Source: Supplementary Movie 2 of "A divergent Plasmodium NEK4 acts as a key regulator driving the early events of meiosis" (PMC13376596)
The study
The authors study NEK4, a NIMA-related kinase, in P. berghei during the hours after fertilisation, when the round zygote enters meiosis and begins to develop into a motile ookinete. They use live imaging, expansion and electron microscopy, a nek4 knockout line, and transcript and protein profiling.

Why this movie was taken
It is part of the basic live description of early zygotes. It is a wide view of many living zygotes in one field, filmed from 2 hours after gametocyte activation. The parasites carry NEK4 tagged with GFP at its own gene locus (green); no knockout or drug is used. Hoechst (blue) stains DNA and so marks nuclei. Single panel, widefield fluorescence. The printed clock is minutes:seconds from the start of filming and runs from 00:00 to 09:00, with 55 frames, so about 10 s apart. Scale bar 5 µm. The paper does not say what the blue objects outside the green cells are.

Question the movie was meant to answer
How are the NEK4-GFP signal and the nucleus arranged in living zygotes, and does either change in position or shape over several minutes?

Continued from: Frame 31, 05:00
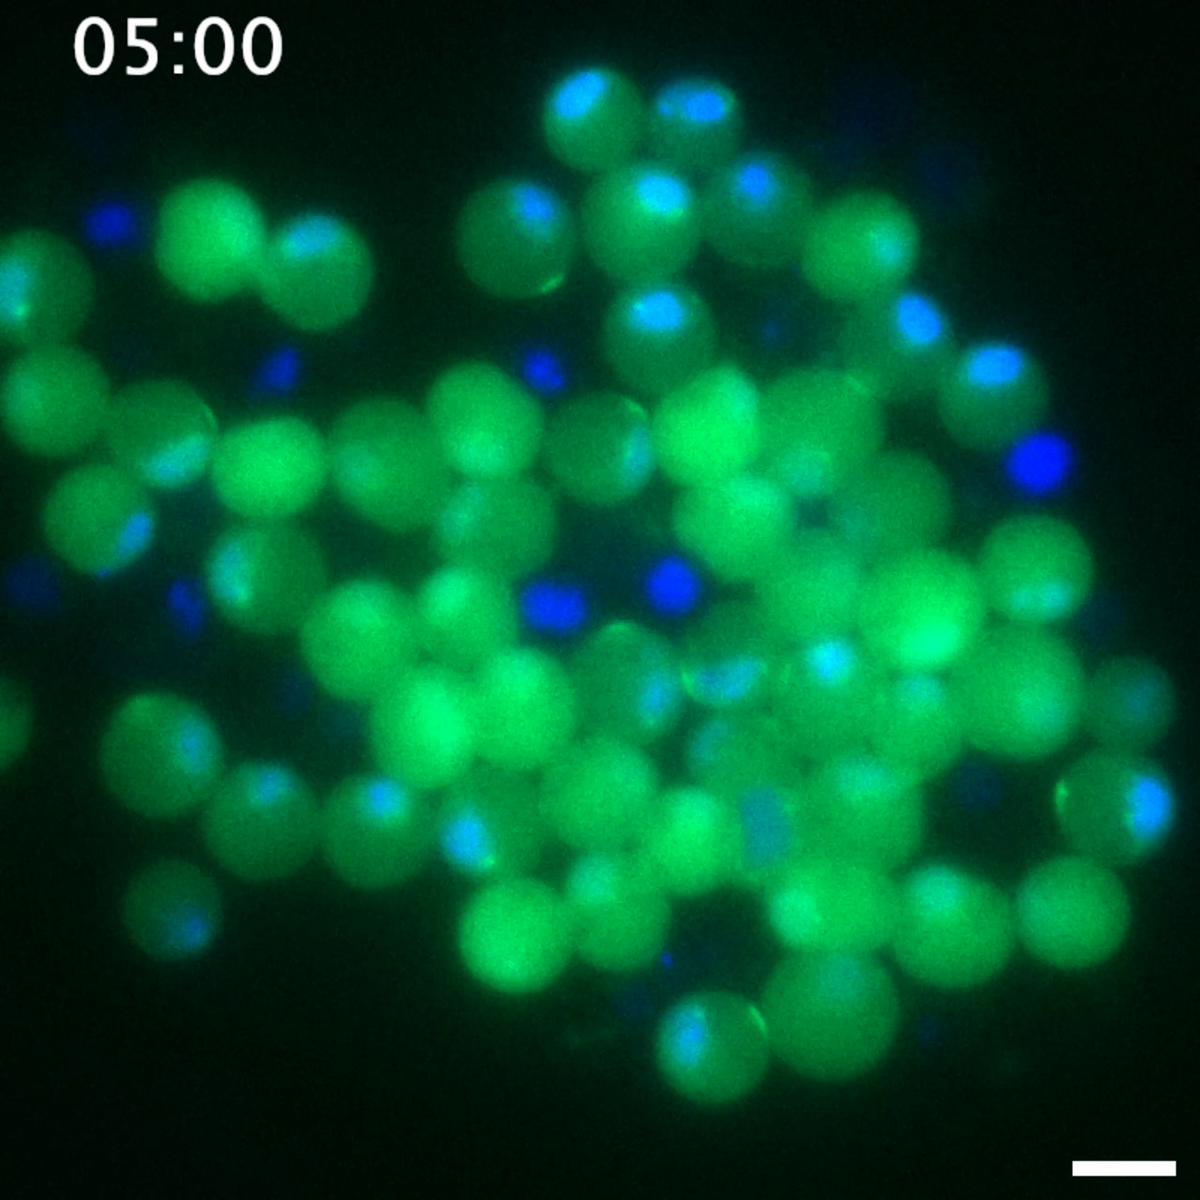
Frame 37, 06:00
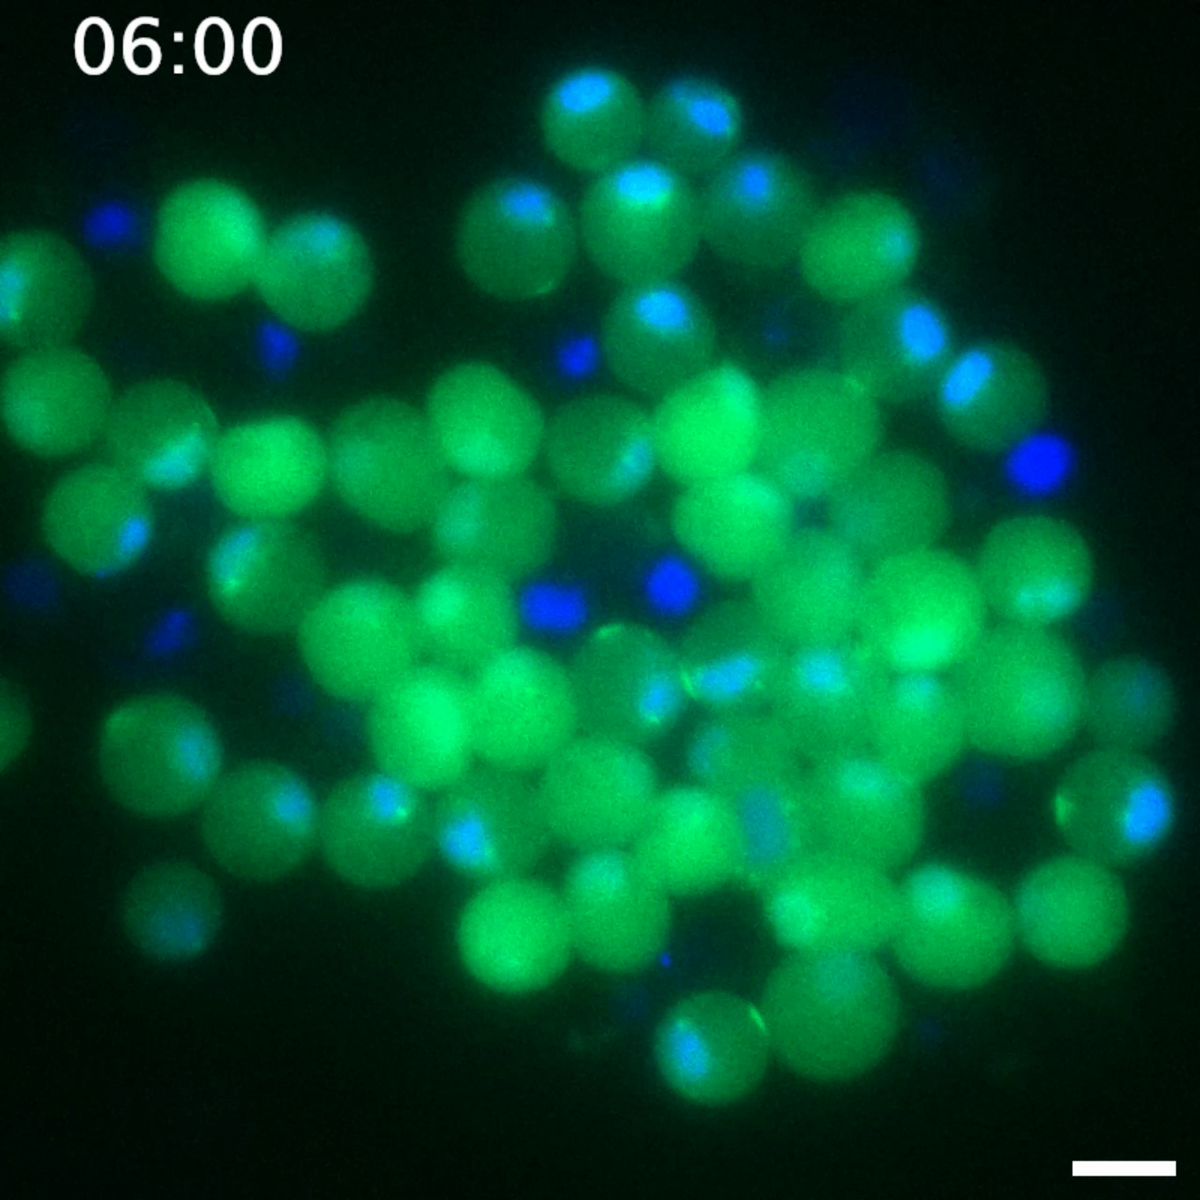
The nuclei keep swinging, and in some zygotes the rim patch shows that the cell is not simply turning with them. In the lowest zygote, the nucleus tips by roughly 30° between 05:00 and 06:00 with a NEK4 focus at its upper end, while the rim patch stays put. In the zygote on the sparse side, the patch returns at 05:30 and shifts a little one way while the nucleus sinks the other way.

On the outer edge, beside a bright unidentified Hoechst body, another nucleus swings by roughly 60° from the top of its cell to the flank, its long axis staying tangential to the rim. No rim patch is visible there, so rolling and movement within the cell cannot be told apart. The touching neighbour's nucleus shifts a little the opposite way, so this is not stage drift. Heat alone could roll a free 5.5 µm sphere in water by tens of degrees per minute, but whole-cell rolling cannot change the angle between a nucleus and a stable rim mark.

Two zygotes now show concentrated NEK4 beside the nucleus: a small focus in one on the lower flank, and a broader accumulation under a flattened nucleus near the top. NEK4 may be near a nuclear microtubule-organising site, although turning into focus could have revealed it. One lower-rim patch weakens; others persist, and a tiny NEK4 dot again shifts along a rim. Intact zygotes show no outgrowth.

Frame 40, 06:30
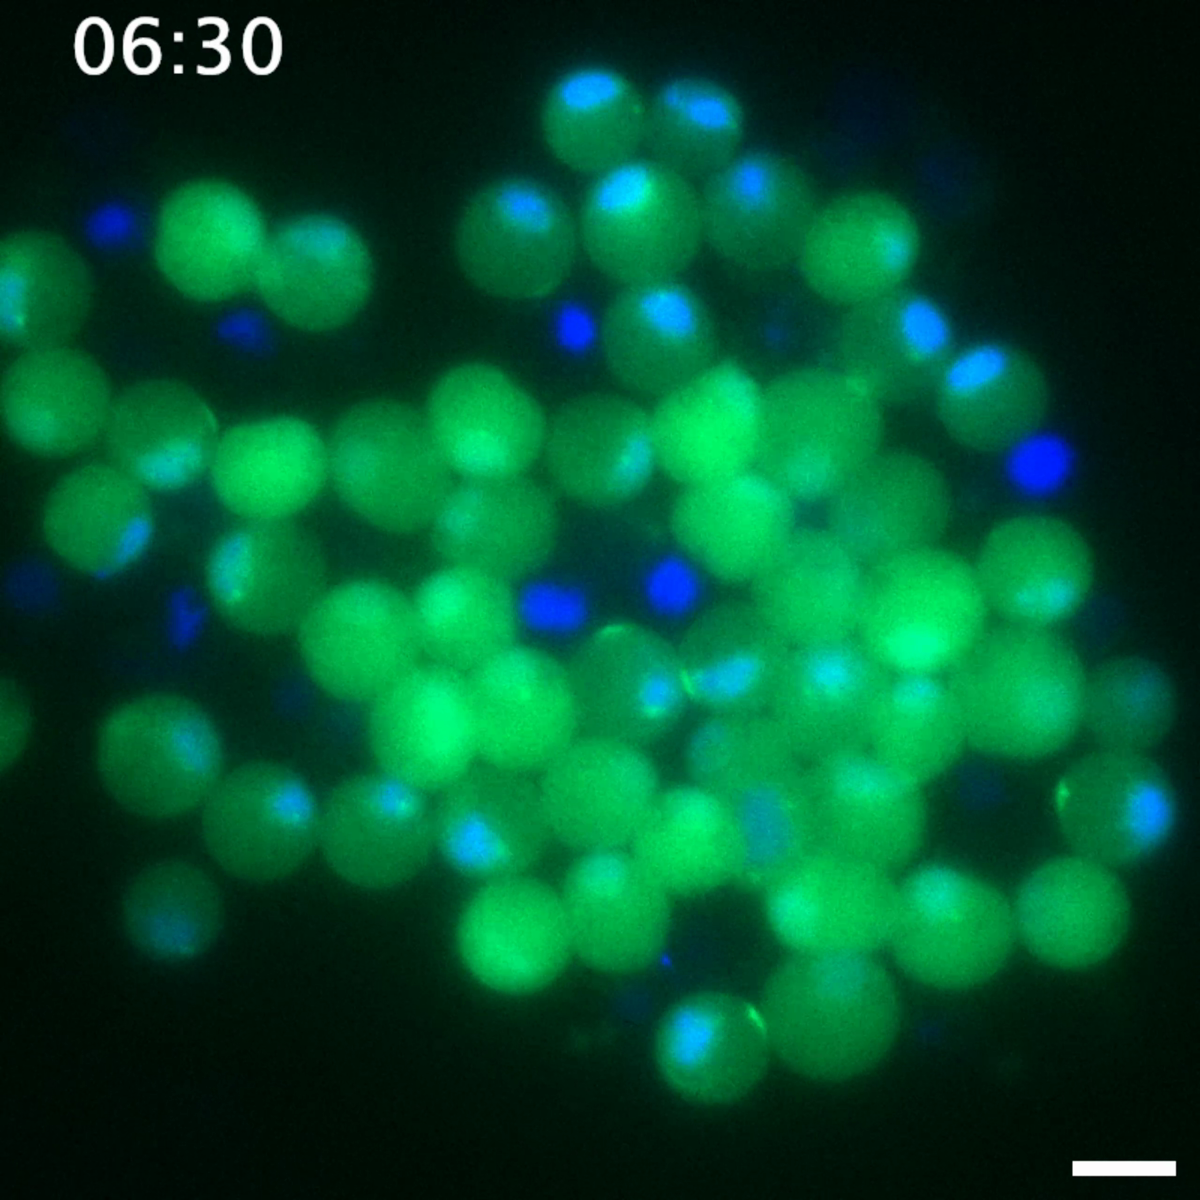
Nuclear swings reverse within half a minute, so they are not a steady one-way rotation. In the lowest zygote, the nucleus tips back by about 25° by 06:30-06:40 while the rim patch stays put, so this reversal happens within a cell that is not visibly turning. The outer-edge nucleus that had swung down to the flank also turns back, by 20-30° toward the top by 06:20, its long axis following the rim; with no patch in view, that one could be rolling. Reversal alone does not choose between thermal motion and an alternating pull from the cytoskeleton.

Near the top, another nucleus tilts toward the opposite shoulder from about 06:10, and the NEK4 accumulation beneath it becomes less distinct. Several unidentified Hoechst bodies drift and tumble between the zygotes, so they are probably unattached, while others stay fixed.

The small NEK4 focus beside the lower-flank nucleus also fades by 06:30, with only a slight nuclear shift; dispersal or a move out of focus would look alike. In a zygote on the sparse side, by contrast, a NEK4 streak stays along the inner face of the nucleus, brightest near one end, suggesting a real perinuclear association, perhaps with microtubules. Rim patches opposite the nuclei of two other outer zygotes persist, and intact cells remain round.

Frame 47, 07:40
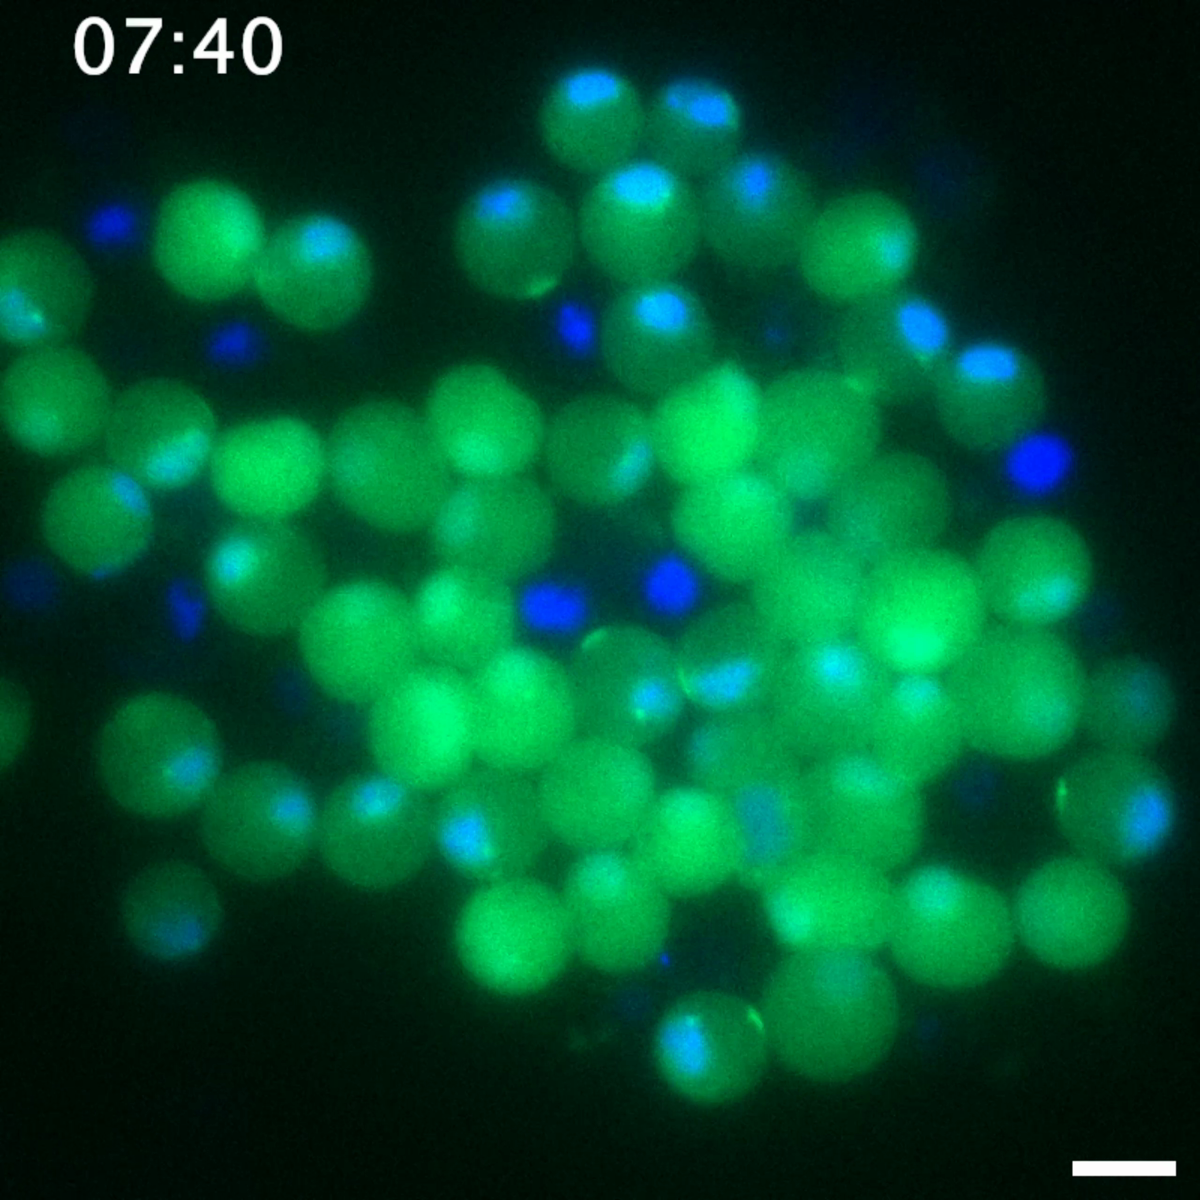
Several nuclei travel far along their cells this minute while rim patches mostly hold still. In the upper zygote, whose lower-rim patch had weakened and is clear again by 06:40, the nucleus swings across the top from one shoulder toward the other, so by 07:00 the two face each other and stay so. On the sparse side, a nucleus sinks by about 40° with a NEK4 focus on its inner face while that cell's patch remains near its upper rim. At the right-hand edge of the cluster, the nucleus slides about 25-30° down its flank under an unmoving opposite patch. These fixed marks make rolling of the whole cell an unlikely explanation for these three.

In a mid-cluster zygote, the patch itself slips about 15° along the rim away from the nucleus and widens their separation; sliding along the cortex, or a tilted roll, would look alike. The outer-edge nucleus tilts back briefly at 06:40, then swings up until it lies flat under the top rim, and one on the far sparse side travels from lower to upper flank; with no patch to refer to, these could be either kind of motion.

The perinuclear streak and the rim patches of two outer zygotes persist, evidence that NEK4 assemblies are stable for minutes. No cell grows out.

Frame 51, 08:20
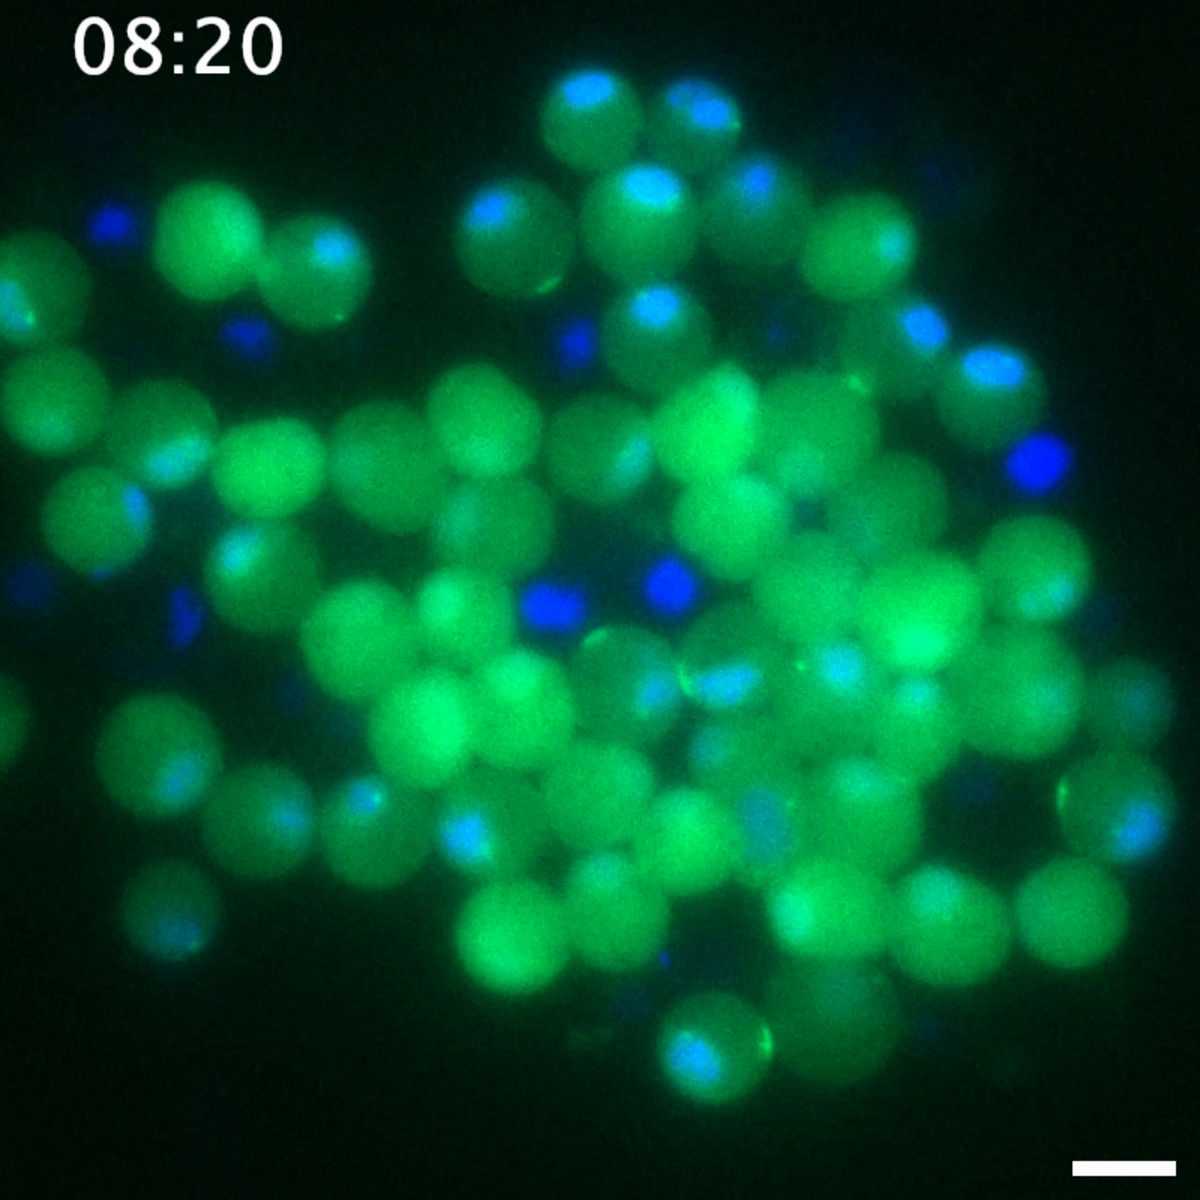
A second NEK4-positive cell, a large one at the cluster's lower outer edge, begins to leak. It dims from 08:10, and by 08:20 it has lost nearly a third of its diffuse NEK4-GFP, leaving a faint round outline, while the zygote touching it stays bright. A faint, brief haze brightens the medium just outside it at 08:10-08:20, as expected of soluble protein escaping through a damaged membrane. Unlike the first cell, it has no enclosed space to drain into. Light stress may contribute.

In the touching zygote, the NEK4 patch, which had kept its place so far, slides about 35° down the rim between 07:40 and 08:00, before that loss, and the nucleus then sinks on the opposite side. Rolling about a tilted axis could carry both downward. In the upper zygote, the nucleus swings another 10-15° with little change in the patch, and on the sparse side a nucleus sinks about 30° further.

The upper zygote's neighbour across the gap shows a tiny NEK4 dot on its rim opposite the nucleus; similar dots have appeared at several places on that rim, so it is a small mobile focus rather than a new patch. Another zygote gains a perinuclear focus; turning into focus or local assembly could explain it. Other patches persist, without outgrowth.

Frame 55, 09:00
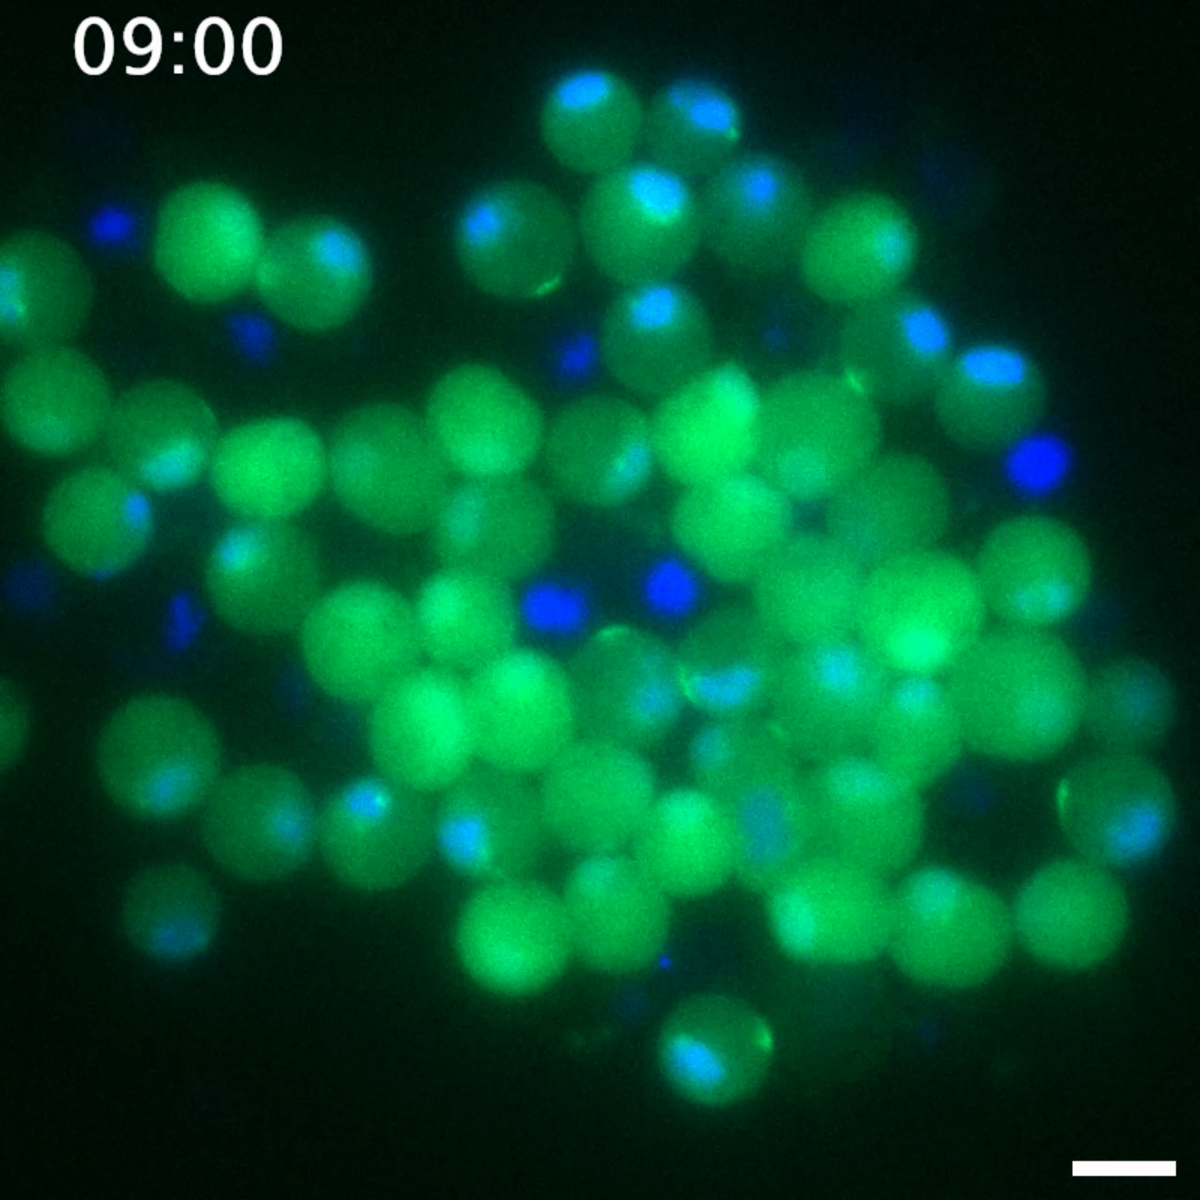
The large NEK4-positive cell that began dimming at 08:10 loses most of its signal. About half is gone by 08:30 and some 70% by 09:00, while the zygote touching it stays bright and keeps its patch. The haze just outside it has gone too, so the escaped NEK4-GFP has spread into the open medium; leakage through a damaged membrane explains this best. Its dim Hoechst signal, present before the loss, fades at the same time, so its nucleus has either dispersed or dropped out of focus. The first cell, in contrast, still shares an undiminished signal with the space beside it, which must be enclosed.

In a mid-cluster zygote, the patch slides about 15-20° along the top rim and the nucleus sinks slightly in the same sense, which suits rolling. In the upper zygote, the nucleus moves on toward its far shoulder while the patch stays, and on the sparse side another nucleus reaches the bottom of its cell. On the far sparse side, a perinuclear NEK4 streak moves up with its nucleus, supporting real association. The tiny dot on the upper zygote's neighbour shifts along the rim and disappears.

Over nine minutes, NEK4 assemblies persist and nuclei keep swinging, often past a rim patch that stays in place, without visible outgrowth. Some cells also roll; local NEK4 turnover remains unresolved.

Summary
These early *P. berghei* zygotes stay spherical while their nuclei swing repeatedly inside them. Most NEK4-GFP is diffuse in the cytoplasm, with a smaller fraction in short rim patches, in foci or streaks beside an off-centre nucleus, and in a few tiny dots that shift along the rim. From other work, zygotes replicate their DNA, enter meiosis and later polarise into ookinetes; other proteins already mark a polarised rim patch at this stage [PMC3828762]. The NEK4 patch may mark the same future apical pole, but no outgrowth appears.

In the upper zygote the nucleus ranges over about 120° while its patch stays within roughly 10°; at the right-hand edge the nucleus swings about 60° past a fixed patch; in the lowest zygote it tips back and forth until 07:40 beside a fixed patch. Those nuclei probably move within the cell. Other cells also turn as a whole: one carries patch and nucleus through about 90° together by 02:00. Two cells lose their contents: one opens at 01:30 and shares its NEK4-GFP with an enclosed neighbouring space, and a larger one leaks into the medium from 08:10.

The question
The movie answers it well for sharp cells. The arrangement is clearest at 00:00, 02:00 and 07:00: diffuse cytoplasmic NEK4, a rim patch or perinuclear focus, and an eccentric nucleus. The nucleus changes position and tilt within tens of seconds and reverses; the patch is usually the steadier of the two, although some slide, fade or appear. In the upper zygote the nucleus crosses from one shoulder to the other between 05:00 and 09:00 past a patch that hardly moves, which rigid rolling cannot explain if the patch is a stable mark. Some nuclei change outline, which turning of a flattened nucleus could explain; true deformation is not shown. A single focal plane leaves cells without a visible patch undecided, and no independent marker confirms that all are zygotes.

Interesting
1. Nuclei swing and reverse past fixed rim patches, often with a NEK4 focus at one nuclear tip. In a companion recording of EB1-GFP zygotes of the same age, a microtubule-associated focus likewise rides the tip of a swinging nucleus. In fission yeast, dynein on microtubules moves the meiotic nucleus back and forth, which helps chromosomes pair [PMC4359684]. I am fairly confident of movement within the cell; the motor is a guess. Microtubule and dynein inhibition, with a surface mark tracked in 3D, would test it. Heat could roll free cells but cannot move a nucleus relative to its own patch.

2. NEK4 has cortical and perinuclear sites that last minutes, and both can be seen in one cell at one time, so they are separate structures. Their identity is uncertain. Tubulin, centrin and apical-ring markers would test whether they are the future apical pole and a nuclear microtubule-organising site.

3. When the first cell opens, cytoplasmic NEK4-GFP evens out with its neighbour in about a minute and the nuclear excess drains more slowly. Most NEK4 is therefore soluble, and the pool in or on the nucleus exchanges less freely. Whether the cell fused or burst into a sealed pocket is open; a membrane dye, a membrane-impermeant dye and varied light dose would tell.

